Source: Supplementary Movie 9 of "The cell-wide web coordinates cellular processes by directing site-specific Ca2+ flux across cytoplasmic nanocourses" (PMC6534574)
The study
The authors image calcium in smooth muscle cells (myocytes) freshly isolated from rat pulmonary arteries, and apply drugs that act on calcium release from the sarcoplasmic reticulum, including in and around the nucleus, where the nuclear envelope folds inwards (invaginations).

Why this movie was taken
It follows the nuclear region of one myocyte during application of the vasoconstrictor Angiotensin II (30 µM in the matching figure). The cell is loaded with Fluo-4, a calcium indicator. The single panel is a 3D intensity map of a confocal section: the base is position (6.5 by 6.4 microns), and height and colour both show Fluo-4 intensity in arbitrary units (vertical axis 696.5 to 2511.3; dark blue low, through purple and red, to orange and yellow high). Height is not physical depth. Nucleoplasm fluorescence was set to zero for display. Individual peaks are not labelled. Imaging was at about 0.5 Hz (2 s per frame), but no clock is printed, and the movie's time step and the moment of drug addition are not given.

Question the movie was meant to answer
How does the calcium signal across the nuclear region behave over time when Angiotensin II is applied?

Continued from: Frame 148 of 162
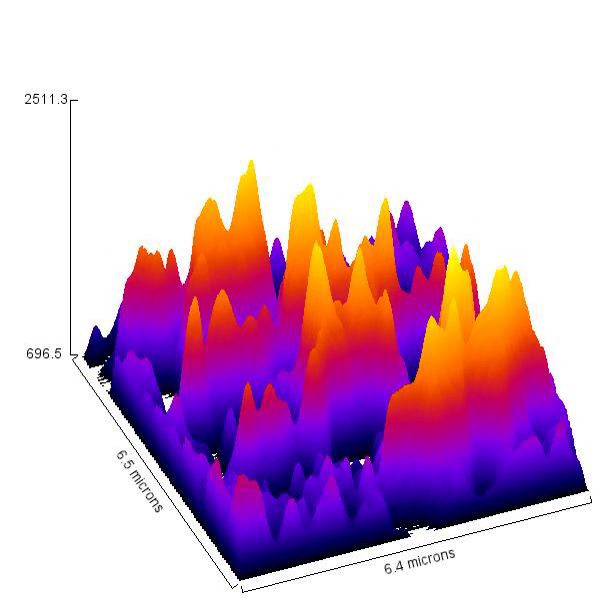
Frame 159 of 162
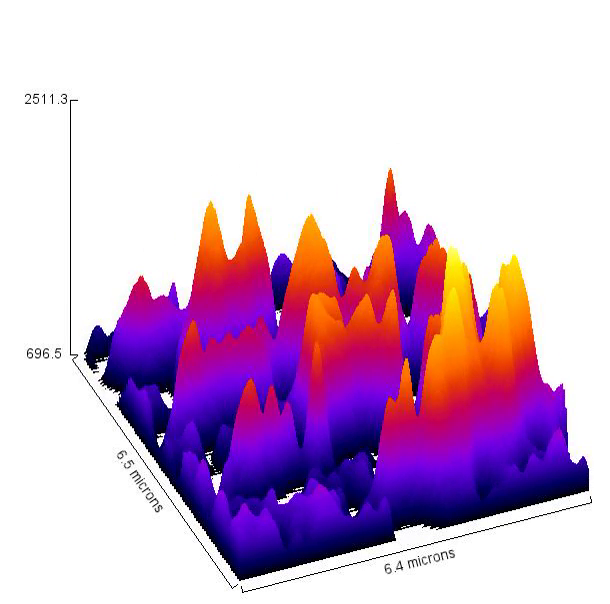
Calcium keeps draining from the nuclear region, and the edge cluster drains with the rest. Its Fluo-4 peaks rebound for one frame at the start and sharpen again near the middle, but its brightest area shrinks to roughly a third of what it was just before frame 148. It remains the strongest site, so release there probably continues, now at a rate that SERCA reuptake exceeds.

Elsewhere the decline goes on. The site beside the back hotspot toward the far flank falls unevenly, and the flank hotspot loses its second peak, then its remaining sharp summit, ending as a low shelf. The central cluster drops, rebounds and drops again, and more gaps reach the display floor. A fading agonist signal, channel inactivation or local SR depletion would produce this.

The near-side hotspot spikes twice but ends near its starting level, while the far-back site shows a narrow peak that subsides and returns. These brief opposite changes fit separate release sites, but noise gives the same flicker, and bleaching or focus drift could add to the shared loss.

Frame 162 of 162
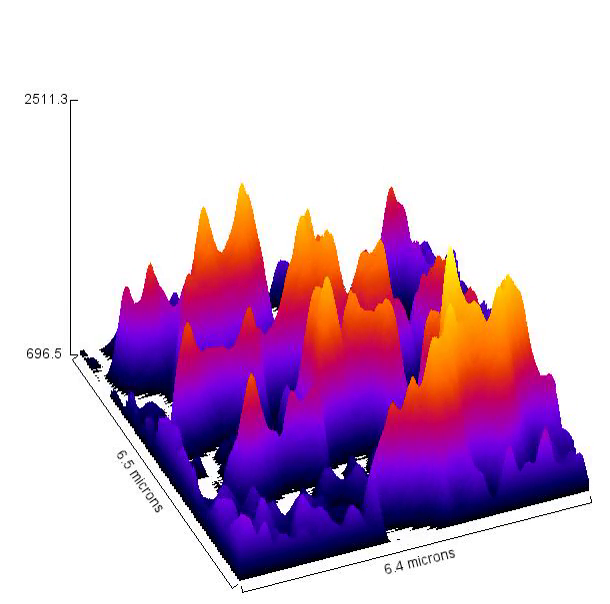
The nuclear region ends the movie with calcium partly cleared but still held at separate sites. The edge cluster remains the strongest: its two summits merge into a broad ridge, then settle into a narrow peak and a lower neighbour with the dip between them still partly filled. SR release there probably continues against SERCA reuptake, though noise could reshape summits this quickly. The narrow spike in front of the central cluster lasts one step, then disappears. The near-side hotspot strengthens briefly before falling to a single sharp peak, and gaps toward the flank widen to the display floor.

Across the movie, calcium climbed slowly and unevenly, held a plateau, then declined site by site at largely fixed positions, with no visible wave. This fits Angiotensin II recruiting release sites confined by the nuclear envelope, probably in invaginations. Without the drug timing, a membrane marker or a receptor blocker, the movie alone cannot prove that cause or exclude focus drift.

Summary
In a pulmonary artery myocyte, the nuclear envelope is continuous with the SR. Its invaginations could therefore release calcium into narrow cytoplasmic strips, while SERCA reuptake, buffering and diffusion limit spread. In these cells Angiotensin II signals need a filled SR and ryanodine receptors, and a cADP-ribose antagonist blocks them [PMC7587525], so ryanodine receptors are the likelier release route here, although IP3 receptors are not excluded.

Times in brackets assume 2 s per frame. For about the first 16 frames (0–30 s), Fluo-4 hotspots flickered without a trend. By frames 23 to 26 (about 44–50 s) the stronger sites averaged 10 to 20% higher above the display minimum, and the rise then continued gradually. The edge cluster reached half of its gain near frame 43 (about 84 s), and most other sites near frames 55 to 60 (about 108–118 s). Calcium stayed high from about frame 75 to 106 (about 148–210 s), when gaps had also filled. Most hotspots then held at least 25 to 55% more Fluo-4 intensity than at the start; the tops of the brightest reached the display limit. Decline followed: low-signal areas and weaker sites mostly fell to half of their gain first (frames 126 to 141), the strong ones later (149 to 158), the edge cluster last. By frame 162 (about 322 s) the near-corner floor was back at its starting level, but the edge, back and central hotspots remained above theirs.

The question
The movie answers this partly. It shows the time course clearly: a slow, shared rise with unequal amplitude, a plateau, then a staggered and incomplete decline. The signal stayed divided into hotspots whose arrangement was largely kept, and no ordered wave was visible, although sampling every 2 s would miss fast ones. In contrast, the same study's Angiotensin II movie of a whole myocyte (Supplementary Movie 10) sags and then brightens abruptly with contraction. The flicker on top of the slow rise is nearly uncorrelated between sites and carries almost no memory from one frame to the next, so events shorter than 2 s and photon noise cannot be told apart. The movie does not show that Angiotensin II caused the rise, because drug addition is unmarked and no control appears. Nor does it locate release in invaginations, since membranes are unlabelled and the nucleoplasm was zeroed. Focus drift remains possible.

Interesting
First, a site beside the back hotspot, toward the far flank, was very weak early on and made the largest relative gain, then stayed clearly above its start at frame 162. It rose gradually and in step with the others, so it was probably a weak site amplified by the common signal, not a separate late event. I am confident of the change, less of its cause, because the field also shifted slightly. Z-stacks with a membrane dye, with and without ryanodine or IP3 receptor block, would test this.

Second, the hotspots shift together toward the far flank by about 0.3 micron between frames 1 and 162, in small steps. Contraction might displace the nucleus, or the stage may have drifted. I am fairly confident of the shift, not its cause. Tracking a nuclear label and a coverslip bead, with myosin inhibited, would separate these.

Third, low-signal areas rose and fell with the hotspots but more weakly. Very low-level spread from nuclear strips into nucleoplasm has been reported with Angiotensin II [PMC7587525], which would fit, but blur could explain it; confidence is low. A nucleus-targeted calcium sensor would tell.

